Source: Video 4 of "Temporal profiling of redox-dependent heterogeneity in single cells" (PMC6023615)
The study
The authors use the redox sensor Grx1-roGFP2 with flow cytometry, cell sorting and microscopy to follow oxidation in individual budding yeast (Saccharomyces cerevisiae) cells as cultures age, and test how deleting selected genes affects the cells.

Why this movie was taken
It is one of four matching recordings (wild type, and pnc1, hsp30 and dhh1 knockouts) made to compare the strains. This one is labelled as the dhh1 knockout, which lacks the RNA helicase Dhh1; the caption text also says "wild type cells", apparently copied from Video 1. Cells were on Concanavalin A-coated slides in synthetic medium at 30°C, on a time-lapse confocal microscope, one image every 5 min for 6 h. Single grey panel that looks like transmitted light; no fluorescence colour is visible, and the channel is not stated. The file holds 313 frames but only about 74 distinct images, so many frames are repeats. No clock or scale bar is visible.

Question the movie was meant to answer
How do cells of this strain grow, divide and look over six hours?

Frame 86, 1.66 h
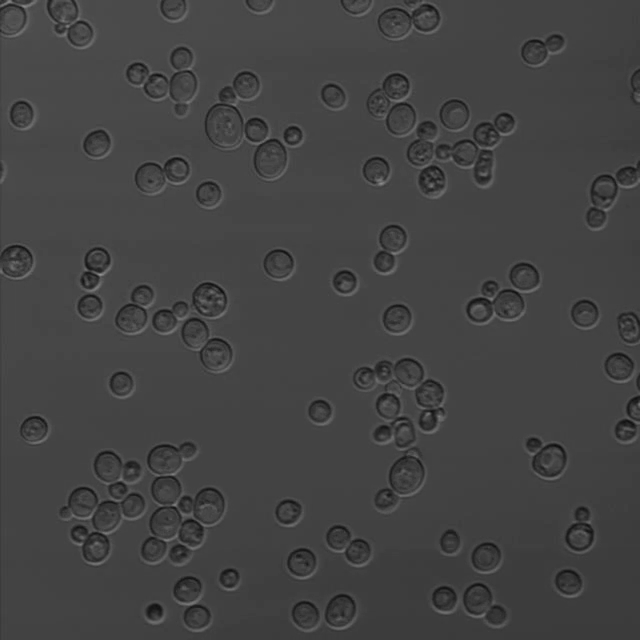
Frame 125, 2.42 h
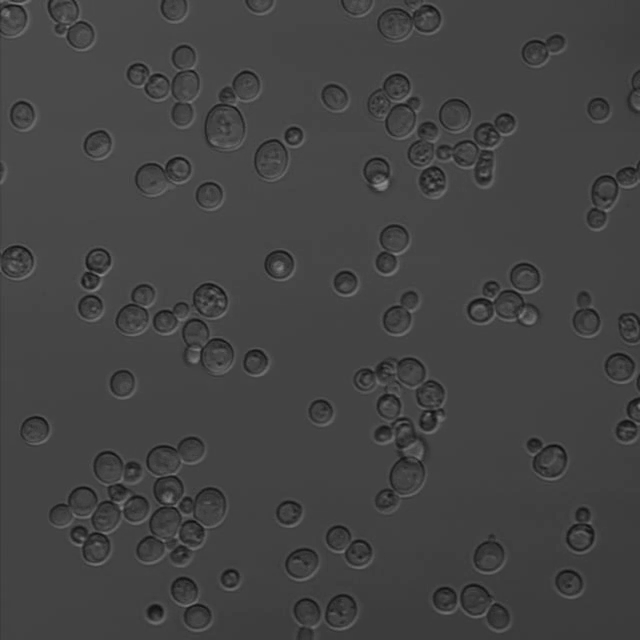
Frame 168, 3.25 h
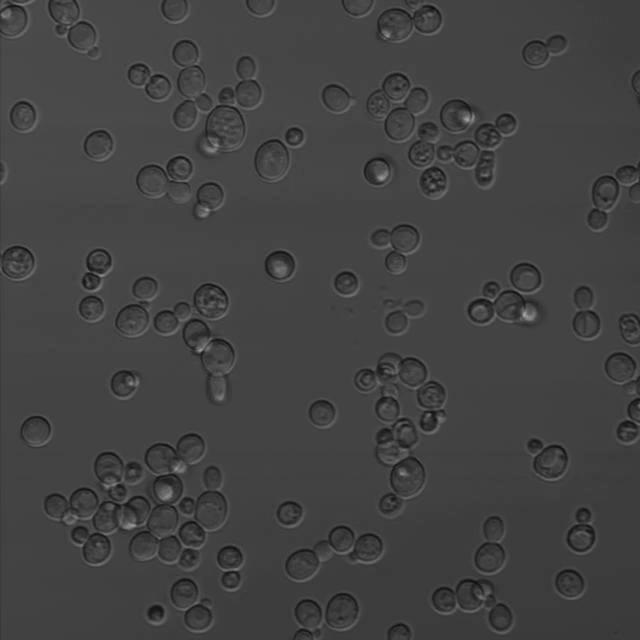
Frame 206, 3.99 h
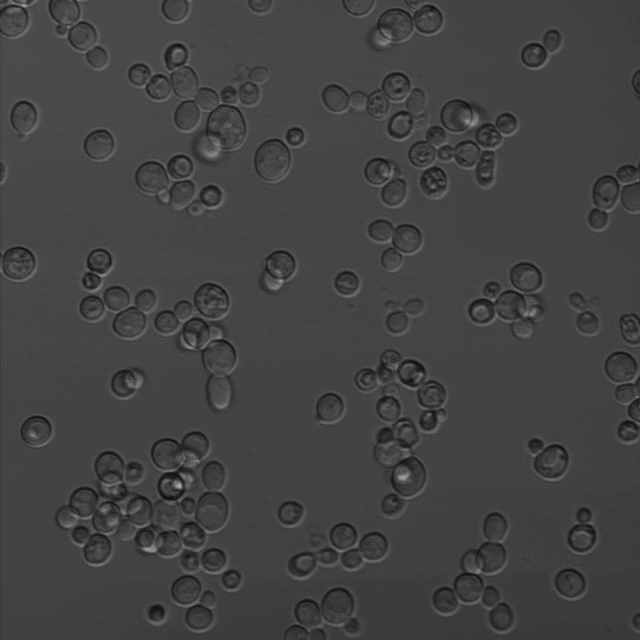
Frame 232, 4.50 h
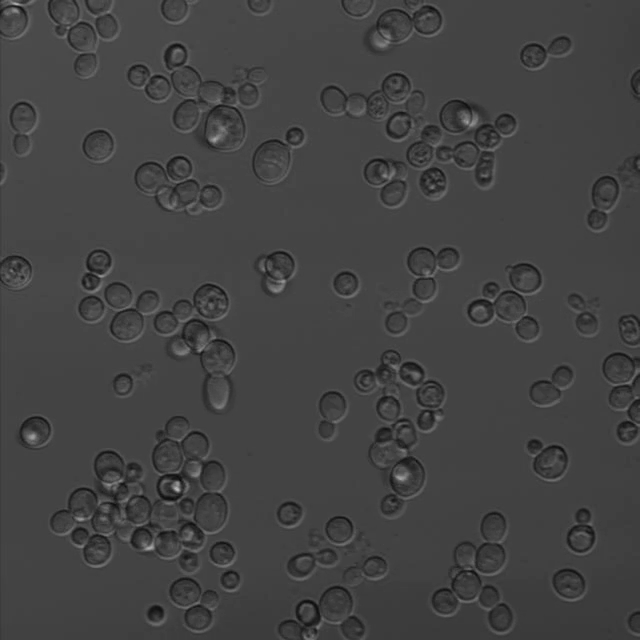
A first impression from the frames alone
Cells that bud earliest seem to survive the stage at which later budders burst. Seen: the mothers that begin buds at about 1.07-1.35 h pass the 70-110 min window with no clear burst. The lower-left one is still turgid in a mother-daughter-bud group near 5 h, and the bottom-edge one probably starts a second bud. The first recorded burst is in a cell that budded at 1.91 h, and the bursts with known bud times come from that onset or later. Inference: cells that leave G1 quickly may carry healthier walls or better-tuned expression of wall genes, so slow restart and lysis would share one cause. The main alternative is that late budders have received more imaging light, or older medium, before dividing. The early group is small and crowding limits tracking.

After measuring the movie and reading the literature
Earliest-budding mutant yeast rarely burst; latest mostly survive too
In one movie of yeast lacking Dhh1, none of the 7 cells that restarted budding first burst at their first division, against 17 of 26 in the next wave, but only 1 of the 9 slowest burst as well, so slow restart and bursting do not simply go together.

Most cells in this field, labelled dhh1 knockout, begin without a growing bud, as a culture restarting from rest would. Over six hours many enlarge, bud and then abruptly collapse, in the clearest cases leaving debris beside the bud neck. The first reader noticed that the earliest budders seemed to escape.

I timed first bud and outcome for 42 mothers. Seven budded by 107 min and none burst at the first division, whereas 17 of 26 that budded at 110-190 min burst. This is fragile. The reader named three early mothers, too few to mean anything alone. Moving the cut to the reader's 1.9 h gives 2 of 10 against 16 of 32 (p=0.15), and allowing for a cut chosen afterwards gives p=0.10. One of the seven burst at 290 min in its second cycle.

The wider claim, that slow restart and bursting share a cause, came out against: of nine cells that budded at 197 min or later only one burst, though some had short follow-up. Bursting was concentrated in a middle cohort.

Nor can the first division of early cells separate a robust cell from a lucky time. Of 18 first-cycle bursts, 16 came 70-120 min after bud emergence. All seven early cells reached 80 min after budding at 145-187 min, before any cell burst (first at 188). The fairer test is their second cycle, begun at 143-210 min beside first cycles of slower neighbours under the same light and medium: 1 of 7 burst against 9 of 18, p=0.18. That leans towards robustness without showing it. A steadily growing light dose fits poorly too, since the latest cells received most light before dividing and mostly survived.

The other three movies cannot test this, because their cells are already dividing. Collapses do occur in hsp30 and occasionally in wild type, so bursting is not confined to dhh1.

The source paper mentions more 'apoptosis' and slow growth in dhh1; its single-cell figures 9 and 10 follow oxidation, not survival. A lysis defect of dhh1 at 37C is published, as is variation in restart speed with cell size and age; early cells here are also larger. My searches found no report linking restart time to bursting in single dhh1 cells.

Verdict: seen, a small cut-dependent contrast in one field, confounded with clock time; untested, its cause and the wall mechanism. Delayed imaging, lower light and osmotic support would decide.

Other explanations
1. Fast starters intrinsically robust, the reader's idea (25%). For: second cycles begun at 143-210 min, 1/7 early mothers burst v 9/18 first cycles begun in the same period; calendar-time log-rank early v middle p=0.023. Against: that second-cycle contrast is not significant (Fisher p=0.18, log-rank p=0.11; 1/7 v 8/16 without ambiguous cells, p=0.18); calendar log-rank v all later p=0.055, and 0.077 without ambiguous cells. The wider claim that slow restart and lysis share one cause came out against: latest starters 1/9.
2. Clock time, light dose or medium (40%). For: no burst before 188 min; an early budder burst at 290. Against: a steadily accumulating dose predicts most bursts in the latest budders; calendar log-rank late v middle goes the other way (1 observed v 4.3 expected, p=0.042). A transient window (188-308 min) is ad hoc.
3. Chance, post-hoc cut, tracking error (35%). For: n=7, permutation p=0.10, result lost at 111-125 min cuts. Against: survives dropping ambiguous cells at the 109 min cut.
4. Cell size. Early cells are larger than middle ones (median fitted radius 15 px; p=0.02), but within the middle group burst and surviving cells do not differ clearly (p=0.15), and cells of radius 17-19 px also burst. A partial confounder at most.
5. Focus or compression artefact. Unlikely for clear cases: shrinkage is abrupt, permanent, with debris, while neighbours stay in focus. Dark-ring collapses without debris are less certain.
Tests needed but not possible here: delayed start of imaging, lower light, osmotic support, redox sorting, a second dhh1 field.

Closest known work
Nearest opened, PMC5040787: dhh1 raises LRG1 mRNA; poor growth at 37C is attributed to lysis because sorbitol helps (data not shown there), and lrg1 deletion suppresses it. Same: wall failure in dhh1. Differs: plate growth at 37C, no single-cell timing. Left as new: only the timing of collapses in single cells at 30C and an unreplicated, non-monotone relation to first-bud time.
PMC5798409 (opened): wild-type yeast leave quiescence at different speeds depending on volume and chronological age, scored under/over 2 h. Same: heterogeneous bud emergence. Differs: passages read do not cover lysis by exit speed.
PMC8858994 (abstract only): E. coli regrowth from stationary phase is heterogeneous and delay tracks damage. Differs: bacterium, no division-stage bursting.
PMC6023615, source (opened): higher death and slow growth of dhh1, no cell-by-cell relation.

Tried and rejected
Monotone link between restart delay and bursting: not supported, latest budders 1/9. Complete immunity of early budders: rejected, one burst in its second cycle. Robustness to the choice of cut: failed at 111-125 min. Steadily accumulating light dose: disfavoured by late survivors. Size as sole cause: not supported. My first pass recorded 0/9 late bursts; re-inspection found one at 360 min, corrected; this raised the permutation p from 0.041 to 0.10. Reader's first bursting budder started at about 110 rather than 115 min, within timing error. Reader's 'probable' second bud of the bottom-edge mother is visible from about 143 min.

